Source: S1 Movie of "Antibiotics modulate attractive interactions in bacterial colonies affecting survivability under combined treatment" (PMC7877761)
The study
The authors let the spherical bacterium Neisseria gonorrhoeae assemble into roughly spherical colonies (early biofilms) in flow chambers at 37 °C under constant nutrient flow, and use single-cell imaging to test whether antibiotics affect colony structure and the behaviour of cells inside colonies.

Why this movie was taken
It is the untreated control, showing wt* gonococci (strain Ng150 elsewhere in the paper) with no antibiotic; a companion movie shows an antibiotic-treated colony. It is one spinning-disc confocal plane, shown as a single panel. The grey signal is fluorescence, very probably the nucleic acid stain Syto 9, which marks individual cells. Purple circles are overlaid by the tracking software on detected cells; a circle that vanishes briefly means that the algorithm lost that cell, not that the cell left. The caption gives a frame interval of 0.03 s (the methods state 50 Hz for tracking), so 170 frames cover about 5 s. Scale bar 10 µm according to the caption; no clock is printed.

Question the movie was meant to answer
How do individual bacteria within an untreated colony behave over a few seconds, and does this depend on position in the colony?

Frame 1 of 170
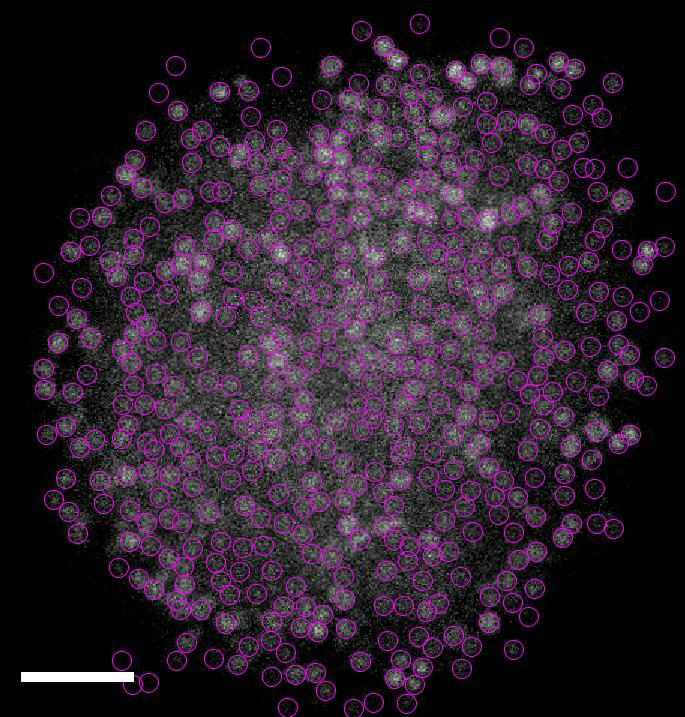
A gonococcal colony is a living aggregate of spherical bacteria, *Neisseria gonorrhoeae*, held together mainly by type IV pili. From other work, each cell extends these thin protein filaments, which bind pili on neighbours, and the retraction ATPase PilT reels them back in. Bonds continually form, pull and break, so the cells stay cohesive yet can still shift past one another. The colony therefore behaves like a viscous liquid droplet, and its surface tension rounds it up.

This untreated movie asks how far individual cells jiggle and rearrange within about 5 s, and whether cells at the rim, with fewer neighbours to hold them, move more than cells deep inside. It sets the baseline for asking whether antibiotics change that behaviour.

At the start the colony is intact and densely populated: this optical section is roughly round, about 55 µm across by the caption's bar, with hundreds of detected cells filling it to the centre and no large cavity. The rim is uneven at the scale of single cells, and some cells sit in close pairs, possibly recent divisions. Uneven Syto 9 brightness probably reflects depth in the focal plane and dye uptake, so it cannot be read as viability. Pili are not labelled, and one frame cannot show motion.

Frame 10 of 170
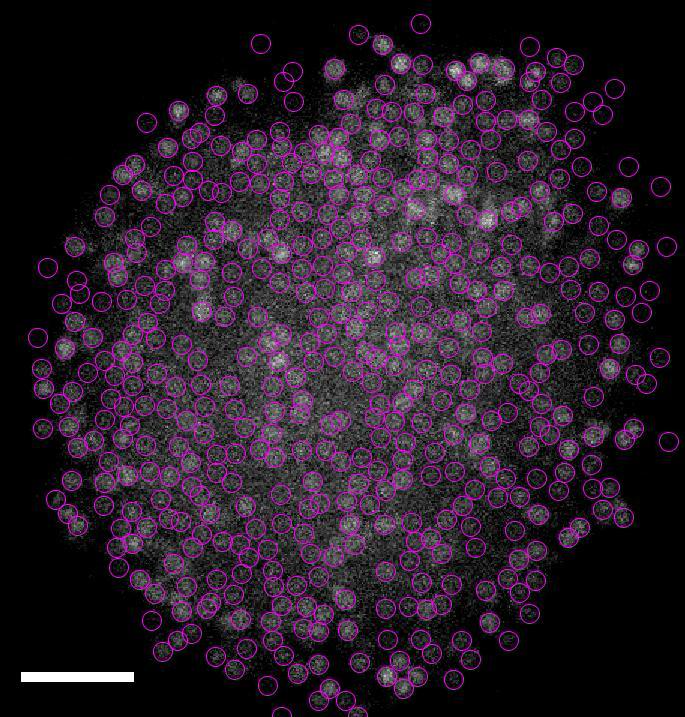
Peripheral cells are already moving more than cells deep in the colony, although only about 0.3 s has passed. Several bright interior cells stay within roughly 0.1-0.2 µm of their starting positions and keep the same neighbours. At the rim, by contrast, some distinct cells shift by 0.5-0.8 µm. One close pair moves inward over several successive frames while keeping its spacing and orientation, so it behaves as a bonded unit, probably a diplococcus. Other rim cells hardly move, so mobility varies even there.

Inner cells are probably caged by crowding and by pilus bonds on all sides, whereas rim cells have free space outside and fewer tethers to balance one another. Retracting pili could pull the pair inward, but thermal jostling or flow acting on loose tethers could also contribute. Still interior cells argue against whole-colony drift. The colony stays intact, and empty or vanished circles do not show that cells have left.

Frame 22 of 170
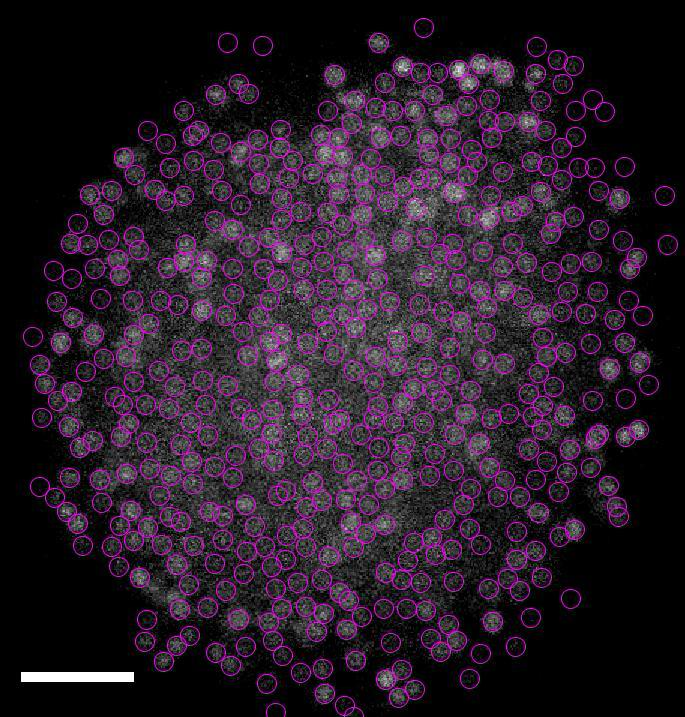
Rim cells are still loosely held while the interior stays caged, and the contrast persists about unchanged over the last 0.36 s: bright rim cells again spread by about 0.5 µm (root mean square), although roughly half of them move less than 0.3 µm. A compact interior group of four cells keeps its geometry, and several bright inner cells remain within about 0.2 µm of their previous positions. At the rim, one cell slides progressively along and slightly outward by roughly 1.4 µm. Elsewhere at the edge, a cluster of four swings about 20° around its brightest member with its spacings nearly unchanged, so these cells move as one bonded unit on a yielding attachment.

By the caption's timing, the sliding cell averages nearly 4 µm/s, faster than the 1-2 µm/s known for gonococcal pilus retraction. Retraction alone therefore probably does not explain it. An unattached cell of this size would typically diffuse about 1 µm in that time, so thermal motion on a slack tether could account for much of the slide; recoil after a bond breaks or flow could add to it. Another distinct rim cell hardly shifts, which supports local differences in tethering rather than uniform drift. The colony remains cohesive, with no clear detachment.

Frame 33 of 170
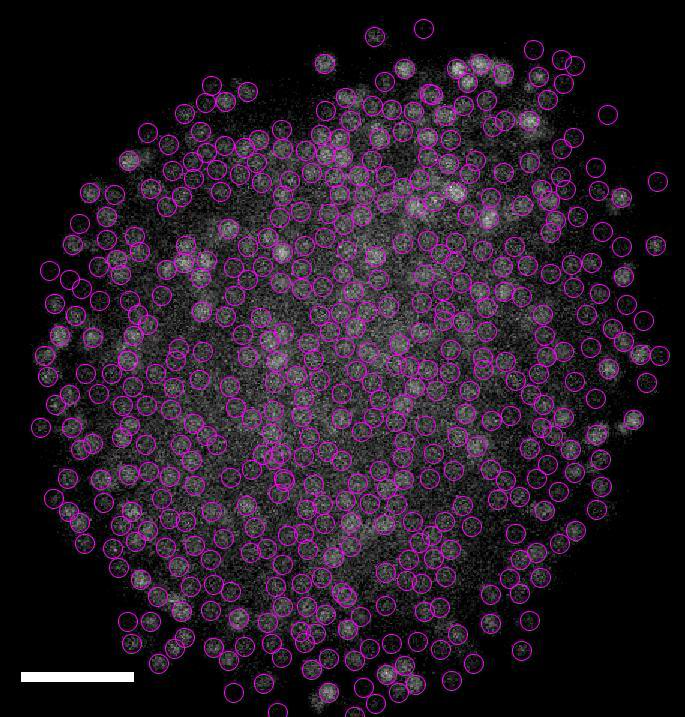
Rim cells keep exploring the slack in their attachments while the interior stays locked in place, so the contrast persists over another 0.33 s. Six or so bright inner cells again hold within about 0.15 µm. One outlying rim cell works outward by about 1.3 µm, and a protruding pair travels roughly 0.7-1 µm along the edge over several frames, turning by nearly 20° with its spacing kept. That steady spacing suggests a diplococcus, or two tightly bound cells, pivoting on flexible tethers.

Being at the rim is not enough to free a cell. A bright group at the edge keeps its arrangement with most members barely shifting, and a bright cell near the mobile pair stays put, so the number or tension of pilus bonds probably matters too. Another group of four shifts inward together by about 0.5 µm. Several of these moves share a direction, so flow could contribute alongside pilus pulling and thermal motion, but the still rim cells argue against bulk drift. I see no clear detachment.

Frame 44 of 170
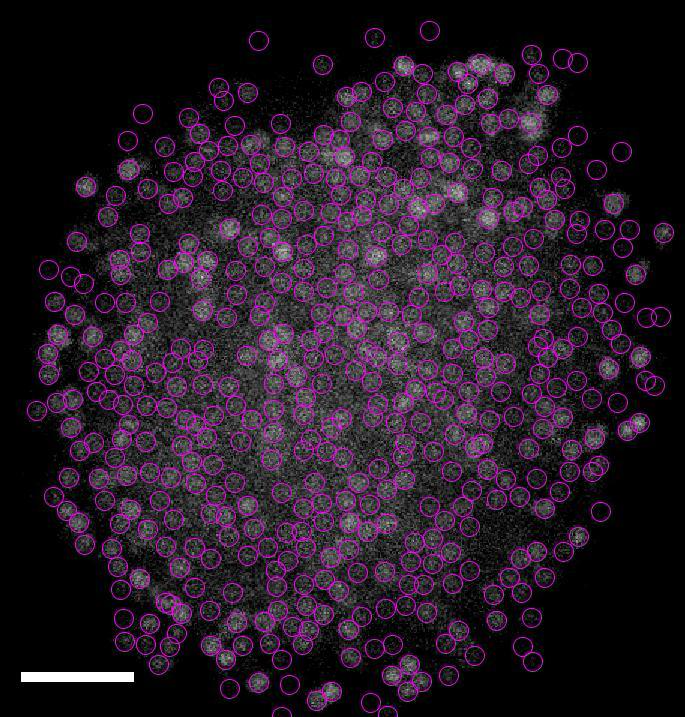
Rim cells are moving within limits set by their local attachments, and neighbouring cells now go in different directions. One bright cell shifts outward by about 1 µm in roughly 0.2 s, then holds its new position. Further along that edge, another barely moves until the end of the interval, then jumps inward by about 0.5 µm, while a third drifts steadily along the rim by about 1.3 µm and two others stay put. Such mixed motion is hard to explain by uniform flow, so it weakens flow as the main driver, though local flow on loose tethers remains possible.

The move-and-hold behaviour probably reflects a bond letting go, or slack being explored, until remaining pili catch the cell. Elsewhere at the rim, a group of four moves together by about 0.4-0.8 µm, so bonds within the group outlast this shift. Bright interior cells again stay within about 0.2 µm, consistent with caging, and the colony remains cohesive.

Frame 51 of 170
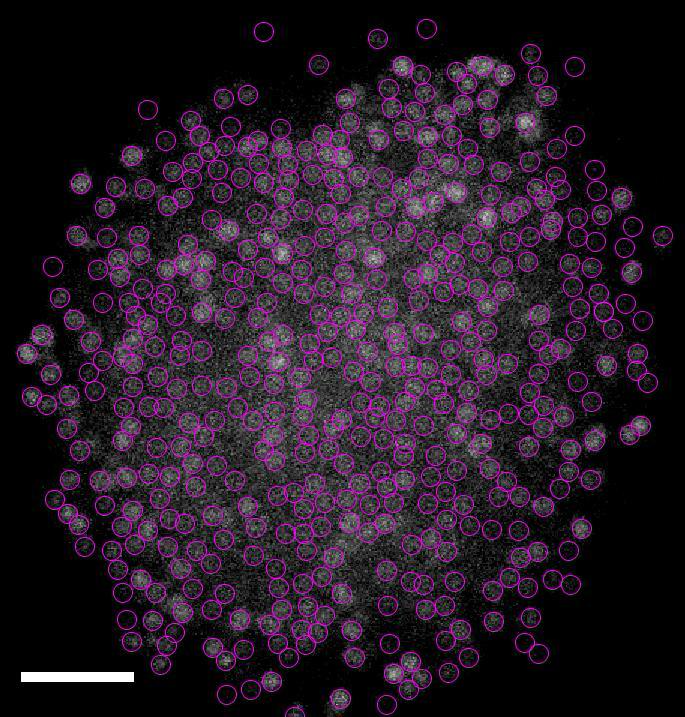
Weakly held rim cells can stay put and then give way abruptly. A close pair at the edge holds its position for about the first 0.1 s, then moves outward, one cell by about 1.4 µm and the other by about 1.8 µm, in the next 0.12 s. The cells keep roughly the same spacing, so they are probably still bonded, while the cell just beside them barely moves.

At more than 10 µm/s by the caption's timing, the move far outruns pilus retraction. A pair diffusing freely would typically cover only a few tenths of a micrometre in that time, so thermal motion alone is also unlikely. A tensed bond probably broke, letting elastic recoil, flow or a pull from other pili carry the pair into slack. The pair remains near the edge, so detachment is not shown.

Other rim cells shift about 1 µm in different directions, whereas a rim group of four and the bright interior cells move only about 0.1-0.3 µm, as caging predicts.

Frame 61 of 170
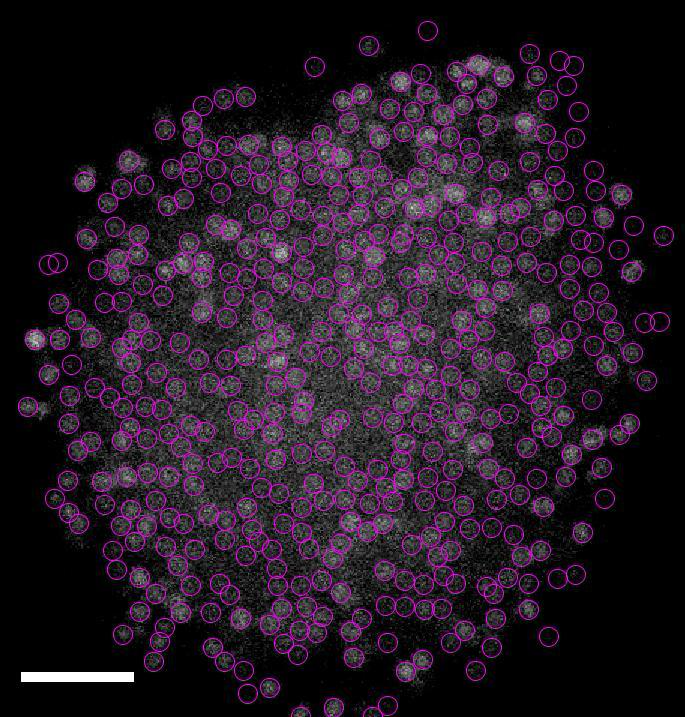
Some loosely held rim cells now swing back toward the colony while bonds within pairs hold. At one edge, a close pair swings through about 50-60° and shifts inward, one cell travelling about 1.4 µm and the other nearly 2 µm, with its spacing roughly kept. The turn builds steadily over about 0.2 s, then stops and holds. On the opposite flank, another pair moves inward by about 1 µm, and at the top edge a bright cell sinks about 1.4 µm into the rim, mostly in the last 0.2 s. These moves point in different directions, all toward the colony, which uniform flow cannot explain.

The swinging pair's centre averages about 5 µm/s by the caption's timing, again faster than steady PilT-driven retraction. A stretched tether recoiling, with thermal motion helping the turn, is plausible, and the stop may mark new or tightened bonds. Inward motion is not general, however: averaged over the bright rim cells there is no clear inward or outward bias, so this looks like tethered cells wandering both ways rather than the whole rim being reeled in. In a rim group of four, two members slide about 1 µm along the edge together while the other two dim, probably tilting out of the plane. Bright interior cells again remain within about 0.2 µm, still caged.

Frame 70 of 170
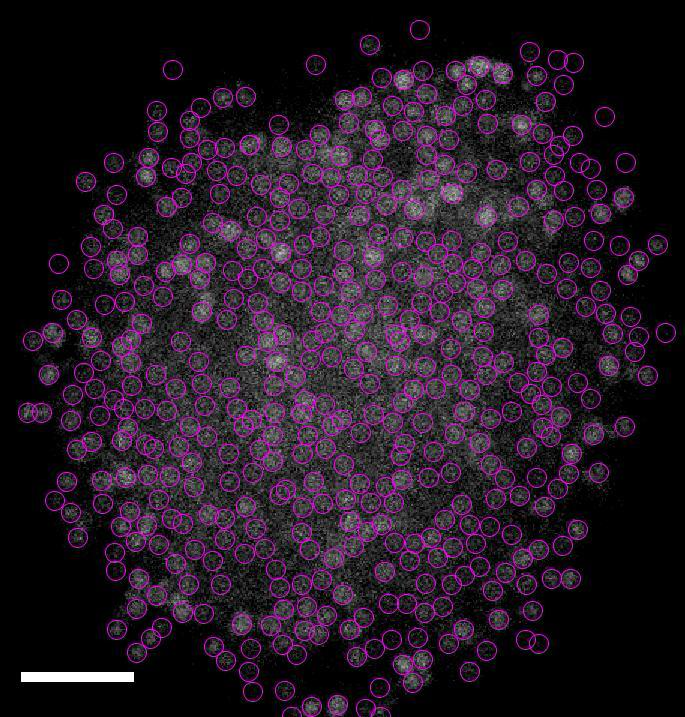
Rim cells are still swinging on uneven attachments, and some of this motion carries them through the focal plane. On one flank, what looked like a single bright cell opens within about 0.1 s into two cells side by side. A third cell then brightens just inside them, about 1.6 µm from the inner one, so that three are briefly visible together. By the end the inner two form a bright pair that has hardly moved, while the original outer cell has dimmed and drifted about 1.2 µm outward. The likeliest reading is a small cluster rolling in depth on its pilus tethers: members stacked above or below tip into the plane as another tips out. A bright neighbour keeps its position but dims, probably shifting in depth too.

At the lower edge, a row of three faint cells appears to swing by about 25° along the rim around its innermost member, mostly in the first 0.12 s, then stops. That is expected if its inner end is anchored and its outer end has few tethers. Bright interior cells stay within about 0.3 µm, still caged, and I see no clear detachment.

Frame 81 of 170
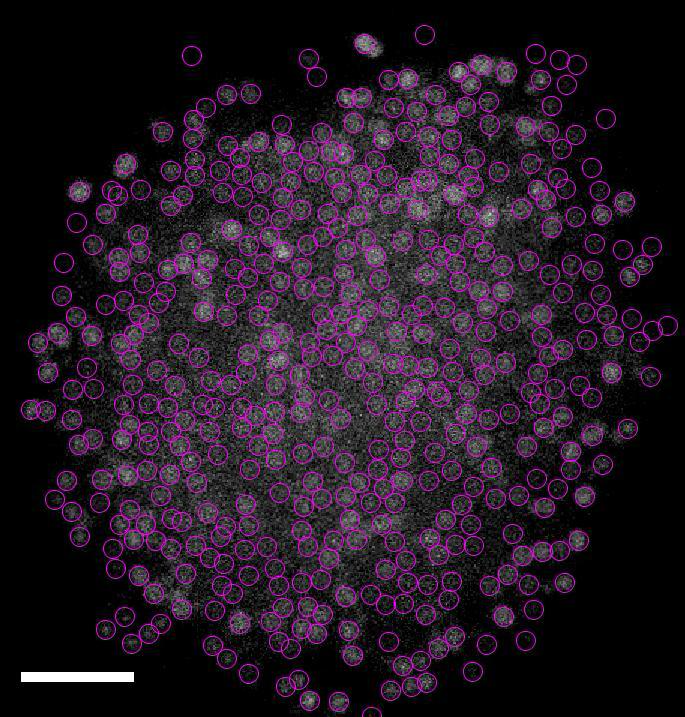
Rim cells are swinging in and out of the imaged plane, so their freedom is three-dimensional. On one flank, a faint edge cell stays nearly in place at first, then brightens from about 0.2 s and ends roughly 1 µm further inward with a second lobe beside it. Over the same period, a bright pair just inside it fades. At the colony's top edge, another faint cell brightens into a close pair while shifting only about 0.5 µm. Syto 9 uptake or division would hardly act this fast, and opposite changes side by side argue against refocusing of the whole colony. Bonded cells have probably rolled on flexible pilus tethers; a fading cell has therefore not necessarily detached.

A neighbouring rim cell brightens, then slides about 1 µm along the edge, mostly in the last 0.12 s. Bright interior cells remain within about 0.3 µm with their arrangement preserved, as caging predicts. The interior as a whole shifts by only about 0.1 µm, too little for whole-colony drift to explain the rim motion.

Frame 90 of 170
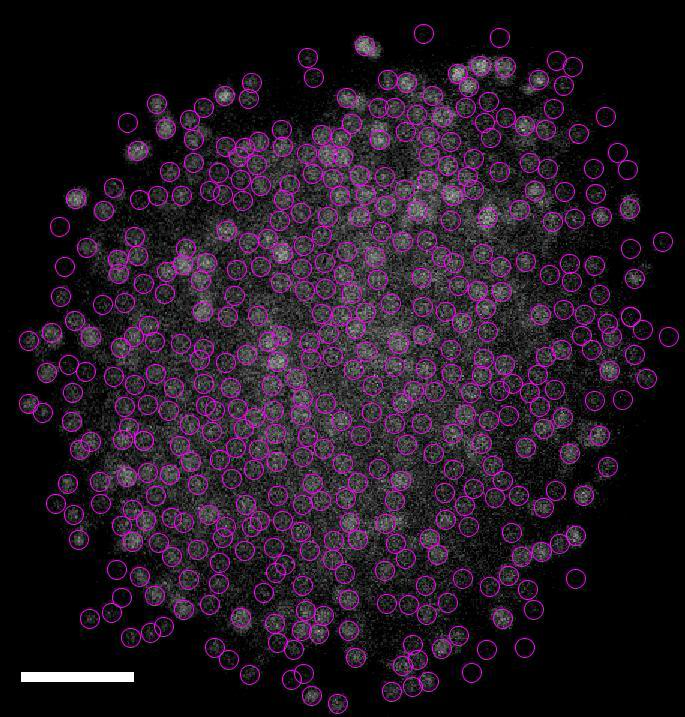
Neighbouring rim cells are moving independently, even in opposite directions, which again points to local tethering. On one flank, a bright cell slides about 1.6 µm along the edge in 0.27 s, progressing over most of the interval. The bright cell next to it slips about 0.7 µm the other way, mostly in the first 0.12 s, so the gap between them widens by about 2 µm. Uniform flow would not separate them. Each is probably drawn toward different anchors, with thermal motion helping, while any pili linking the two stretch or let go.

A third cell beyond the sliding one stays within about 0.4 µm, but a faint cell appears on its outer side. Another cell further along brightens almost in place. Both fit rim cells rolling into the focal plane rather than arriving from outside.

Bright interior cells remain within about 0.3 µm, and a bright rim group at the top also largely holds, so attachment at the edge stays patchy.

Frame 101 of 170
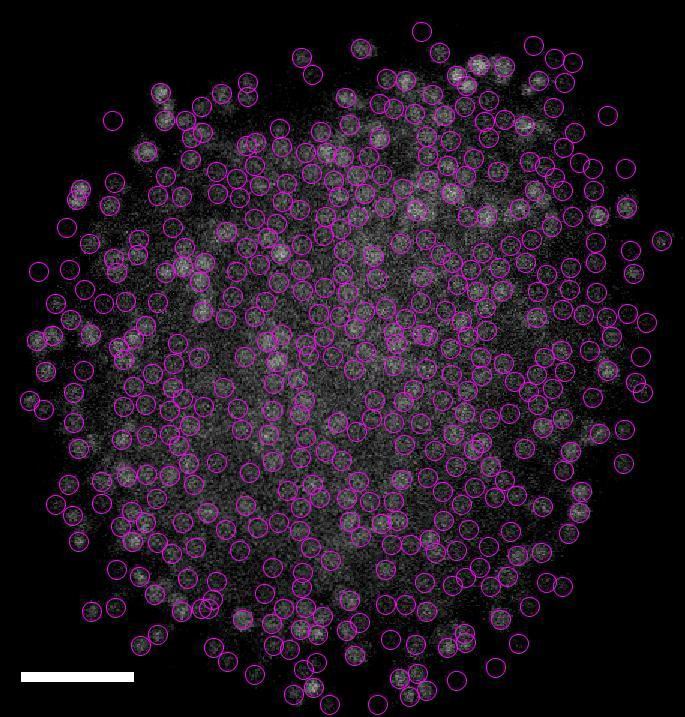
Rim cells keep turning through the focal plane on flexible tethers. On one flank, a single bright cell holds for roughly the first 0.06 s, then becomes two within about another 0.06 s, and both persist. This is far too fast for division, so a partner stacked above or below has probably tipped into view, or a neighbour has slipped in. They end about 1.8 µm apart, wider than a septum-joined diplococcus should be, so they may be linked only by pili. On the opposite flank, another bright cell opens late into a pair about 1 µm apart, a better match to a diplococcus.

At the bottom edge, a loose, faint cluster reorganises. Two of its members shift outward by about 1 µm while others fade or brighten, and over the last 0.12 s four cells lie in a compact block. The cluster has probably rolled until four bonded cells share the focal plane, though drawing together by pili could also contribute. The bright group at the top edge and the bright interior cells mostly stay within about 0.2 µm, as caging and patchy attachment predict. No clear detachment is visible.

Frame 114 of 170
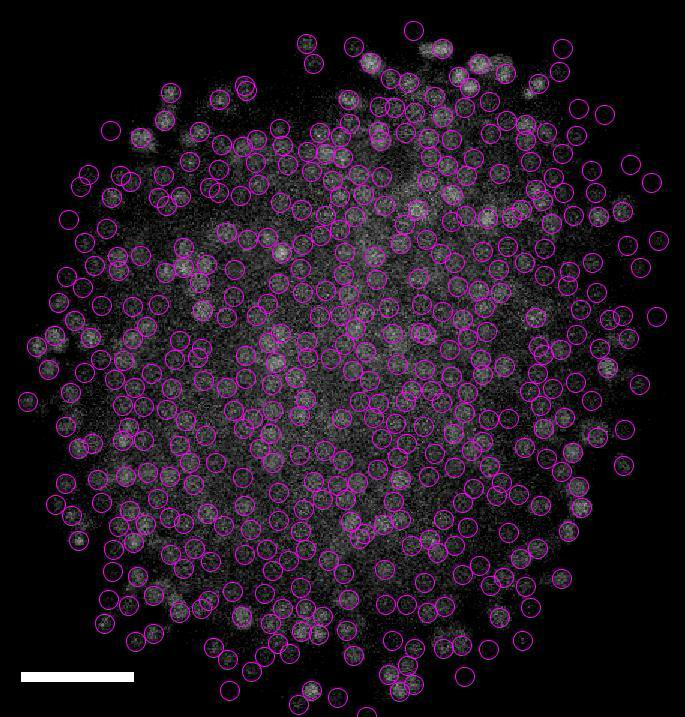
Rim clusters move back and forth on elastic moorings, while the interior stays caged. On the upper-left flank, a close pair holds for less than 0.1 s, then slides together about 1.8 µm along and slightly outward in roughly 0.1 s with its spacing kept, and fades soon after stopping. It moved as a bonded unit and probably then tilted out of plane, though detachment cannot be excluded. A nearby bright cell moves about 1.2 µm outward along the edge, mostly in the second half.

At the top edge, a bright cell instead sinks about 1.6 µm toward the colony over the whole interval and brightens, while a neighbour brightens and opens into two. Such opposite motions and brightness changes argue against uniform flow and whole-colony refocusing. Retracting pili could draw the sinking cell in, at about 4 µm/s by the caption's timing, only with help from tether recoil or thermal motion.

The bottom-edge block of four moves about 0.9 µm sideways and partly inward; one member dims midway and returns, and the arrangement ends nearly unchanged, so bonds within it probably survive. Bright interior cells stay within about 0.2 µm.

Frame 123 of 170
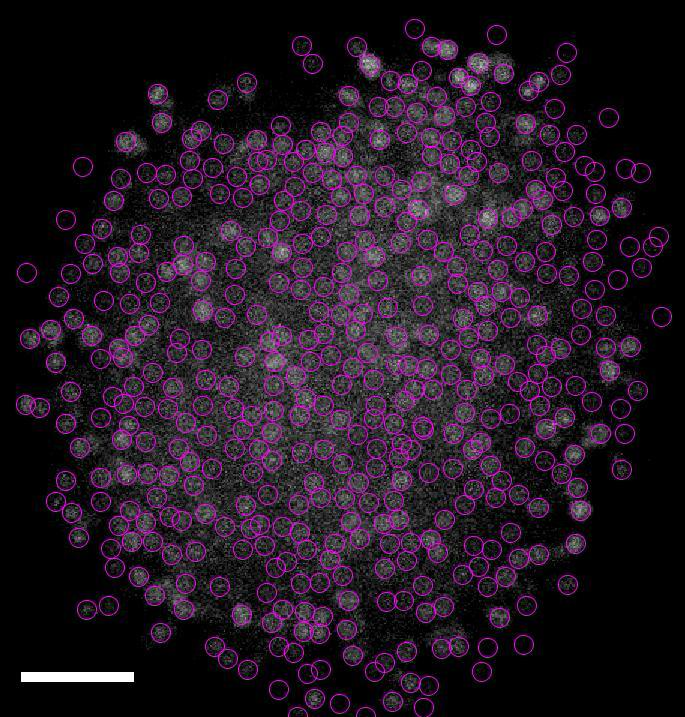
Rim tethers are giving way and catching again cell by cell while the interior stays caged. On the upper-left flank, a bright cell holds for roughly the first 0.1 s, moves about 1 µm outward over the next 0.1 s with a fainter companion, then stops. Another bright cell nearby makes its outward shift of about 1 µm earlier, while the one between them moves only about 0.4 µm. Staggered timing points to separate releases, probably bonds breaking or slack being taken up, rather than one push by flow.

On the left edge, two neighbours shift together by about 0.7 µm while a bright cell just inside them stays put, so they probably share a bond but not its firmer anchoring.

The bottom-edge group of four first moves outward together by nearly 1 µm, still compact, and then loses its arrangement within about 0.1 s as most members dim. The cells may have rolled out of plane or their links may have loosened; one plane cannot tell which. Bright interior cells stay within about 0.3 µm.

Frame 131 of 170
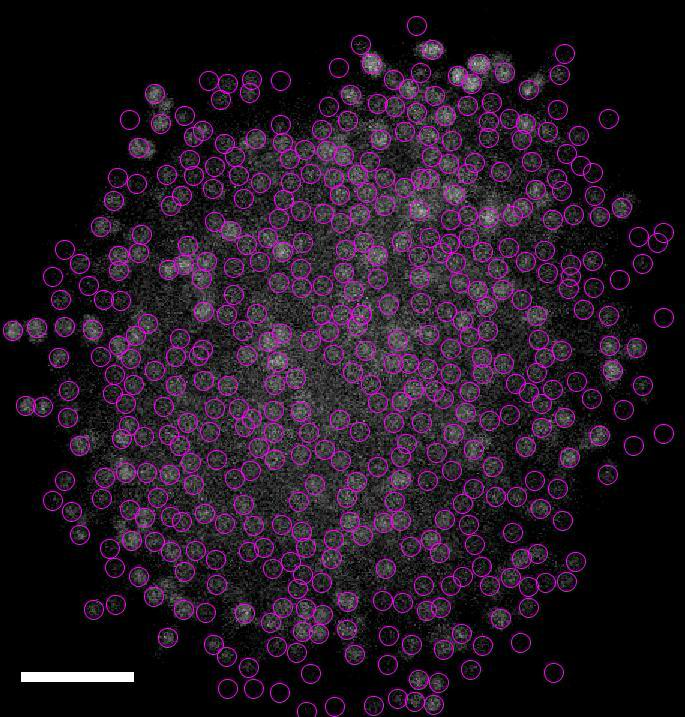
A string of rim cells is being drawn out from the colony while its inner end stays anchored. On the left edge, four cells in a zigzag straighten into a row, lengthening from about 5.5 to 7 µm. The outermost moves about 1.6 µm, the innermost only 0.5 µm, and the motion slows by about 0.2 s. The outer two keep their roughly 2 µm gap, too wide for touching cells, so pili probably bridge it. Retraction toward the colony cannot push cells outward; flow or thermal motion probably takes up slack after side bonds let go. A nearby rim pair barely moves, so tethering still varies.

At the bottom edge, a compact group of four is visible again, so the earlier loss of its arrangement more likely reflected rolling through depth than broken links. Two bright cells on the lower-right flank fade, through tilting or possibly detachment. Bright interior cells stay within about 0.3 µm, still caged.

